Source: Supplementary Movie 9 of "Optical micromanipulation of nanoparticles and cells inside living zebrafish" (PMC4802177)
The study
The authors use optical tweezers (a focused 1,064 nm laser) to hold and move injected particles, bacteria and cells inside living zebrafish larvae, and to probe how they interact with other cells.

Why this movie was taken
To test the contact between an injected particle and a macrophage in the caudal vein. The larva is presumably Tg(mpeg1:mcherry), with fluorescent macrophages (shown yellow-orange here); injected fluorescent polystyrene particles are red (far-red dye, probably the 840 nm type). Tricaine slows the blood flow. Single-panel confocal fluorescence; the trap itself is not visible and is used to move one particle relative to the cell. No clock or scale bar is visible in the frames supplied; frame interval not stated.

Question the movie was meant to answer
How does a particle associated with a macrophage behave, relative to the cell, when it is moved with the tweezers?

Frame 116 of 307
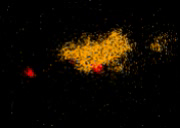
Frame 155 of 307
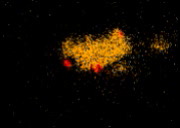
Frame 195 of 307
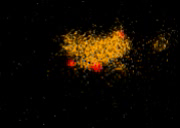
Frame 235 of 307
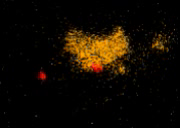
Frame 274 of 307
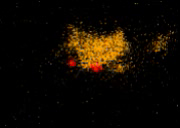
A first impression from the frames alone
Touched end of the macrophage withdraws and regrows on the side facing away from the particle. Seen: the tapered end stays broadly spindle-like through the first outward trip. It blunts as the particle comes back (about 140-155). While the particle sits next to it, the old tip loses signal and a lobe rises on the far side, giving a two-horned cell by about 235. A thin dark gap often separates particle and labelled cytoplasm. Known: macrophages normally protrude toward and around targets they engage. Inference: this could be local retraction from a mechanical contact, a response to the near-infrared trap parked at the cell edge (heating or optical force), or spontaneous repolarisation. The background predicts particle behaviour, not a cell that turns its growth away from the bait. This is one cell, so coincidence is a serious alternative.

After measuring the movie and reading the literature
Macrophage arm swings away beside a trapped particle
In one zebrafish macrophage, the end beside a laser-held bead pulled in and swung to the opposite side; the swing began while the bead was still about 13 micrometres away and went faster once it was close, so whether the bead, its laser or neither caused it cannot be told from this film.

The cause of this event is untested: one cell, one episode, no trap-only or bead-only control, no depth information. What is seen is solid. A spindle-shaped macrophage loses nearly 3 um of its left tip while the upper edge of that arm rises over 4 um, giving a two-horned cell by about frame 235. A fixed second particle, a steady right half and constant mask area argue against drift, bleaching or loss from view. Both edges of the arm rise together, so 'swings and shortens' describes it better than 'withdraws and regrows'.

The timing cuts both ways. The far-side lobe rises above baseline at f94-110, with the particle about 13 um off, and nearly doubles the baseline at f113-128, before the particle is within 6.9 um. This meets one of the first reader's refuting conditions for the start of the change. But the edge then speeds up, from 1-2 to about 4-7 um/min, as the particle comes close and is parked, whichever threshold is used, and slows when it leaves. The break in speed is placed at f144, with an interval of f141-195, so it cannot be tied to first contact. The second approach settles nothing: its edge speed runs from -0.8 to 4.1 um/min depending on threshold. The parked particle stays 1.6-2.1 um from labelled cytoplasm, so contact is unproven.

The comparison cell in Movie 7 is mixed. Its outline changes more than this one in 4 of 6 windows, but its edge advance reaches this cell's fast phase in 1 of 6, soon after an axial stage move. Movie 8 is the endothelial experiment.

Fig. 2c displays the change; the paper does not mention it and reports no interaction in that window. The '55.2 s' panel matches frames at about 73-85 s, so the figure makes the reshaping look too sudden.

Withdrawal with growth elsewhere is known for repelled osteoblasts and wounded Dictyostelium. The nearest work, 1,064 nm light on zebrafish macrophages, reports extension and steering.

My reading: an ongoing shape change (about 52%), with hastening by the nearby bead or trap light a serious rival (about 33%). An empty trap, a held bead and neither, in random order with z-stacks, would decide.

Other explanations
A. Nearness of the particle, or of the trap light, hastens the swing (about 33%). For: 4-7-fold faster edge motion during approach and parking, robust to threshold, on the side opposite the particle; 1,064 nm light can act on zebrafish macrophages (PMC12086205). Against: onset precedes the return; gap to labelled cytoplasm; one episode; break time uncertain (f141-195); that paper found extension and steering by light, not withdrawal. Trap power in this clip is not stated apart from 5 W for the late detachment attempt. Untested: trap alone against bead.

B. Delayed recoil after the particle was plucked off at f10-20, or pull by the proposed tether (about 5%). For: tip signal falls fastest then. Against: part of that is the particle's own colour leaving the box; the swing is upward, not along the pull.

C. Tilt of the arm through the confocal section (about 8%). For: single plane; total green falls from about 250 to 220-240; a brief brightening at f94-110 (ref 131.6 against 126-128). Against: constant mask area, smoothly moving band. Not excluded without z-stacks.

D. Drift, bleaching, display artefact (about 2%): fixed second particle, stable reference and right end.

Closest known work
Nearest: PMC12086205 (passages read): focused 1,064 nm light on the edge of macrophages, in vitro and in larval zebrafish, evokes pseudopodia over minutes and steers the cell by them. Same: wavelength, cell type, animal. Differs: extension and steering by light, rather than an arm swinging away. Left as new: only the description of one arm moving away beside a trapped bead, cause unknown.

PMC4802177 (source, passages read): same cell, shape change visible in Fig. 2c but undiscussed.
PMC5482063 (passages read): osteoclast contact or local Plexin-B1 activation collapses osteoblast protrusions and induces new ones away; different cell and a molecular repellent.
PMC6414676 (passages read): Dictyostelium wounded at the front by laser retracts and protrudes elsewhere; true wounding.
PMC4549648 (passages read): optically placed Sema3A vesicles or beads cause growth-cone retraction; specific repellent.
PMC3013098 (keyword passages): trapped pathogens placed beside RAW cells; nothing on withdrawal in the passages read.
PMC7877599 and PMC7465517 (search abstracts only, not opened): amoeboid cells constantly change shape.

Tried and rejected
Drift, bleaching and cuts: not supported. Threshold artefact in edge speed: rejected for the fast phase by four fixed thresholds, but the same test showed that the second-approach speed is unreliable. Precise breakpoints: too uncertain to tie the speed-up to first contact. Local fading around the trap in the last phase: measured, not usable because the particle overlays the cell. Movie 7 as a clean control: rejected; focus change, a neighbouring trap, and beads at the immobile cell's own end early on. Nine searches found no report of a macrophage arm moving away from an optically held bead in vivo; this is limited to the openly licensed titles and abstracts searched.

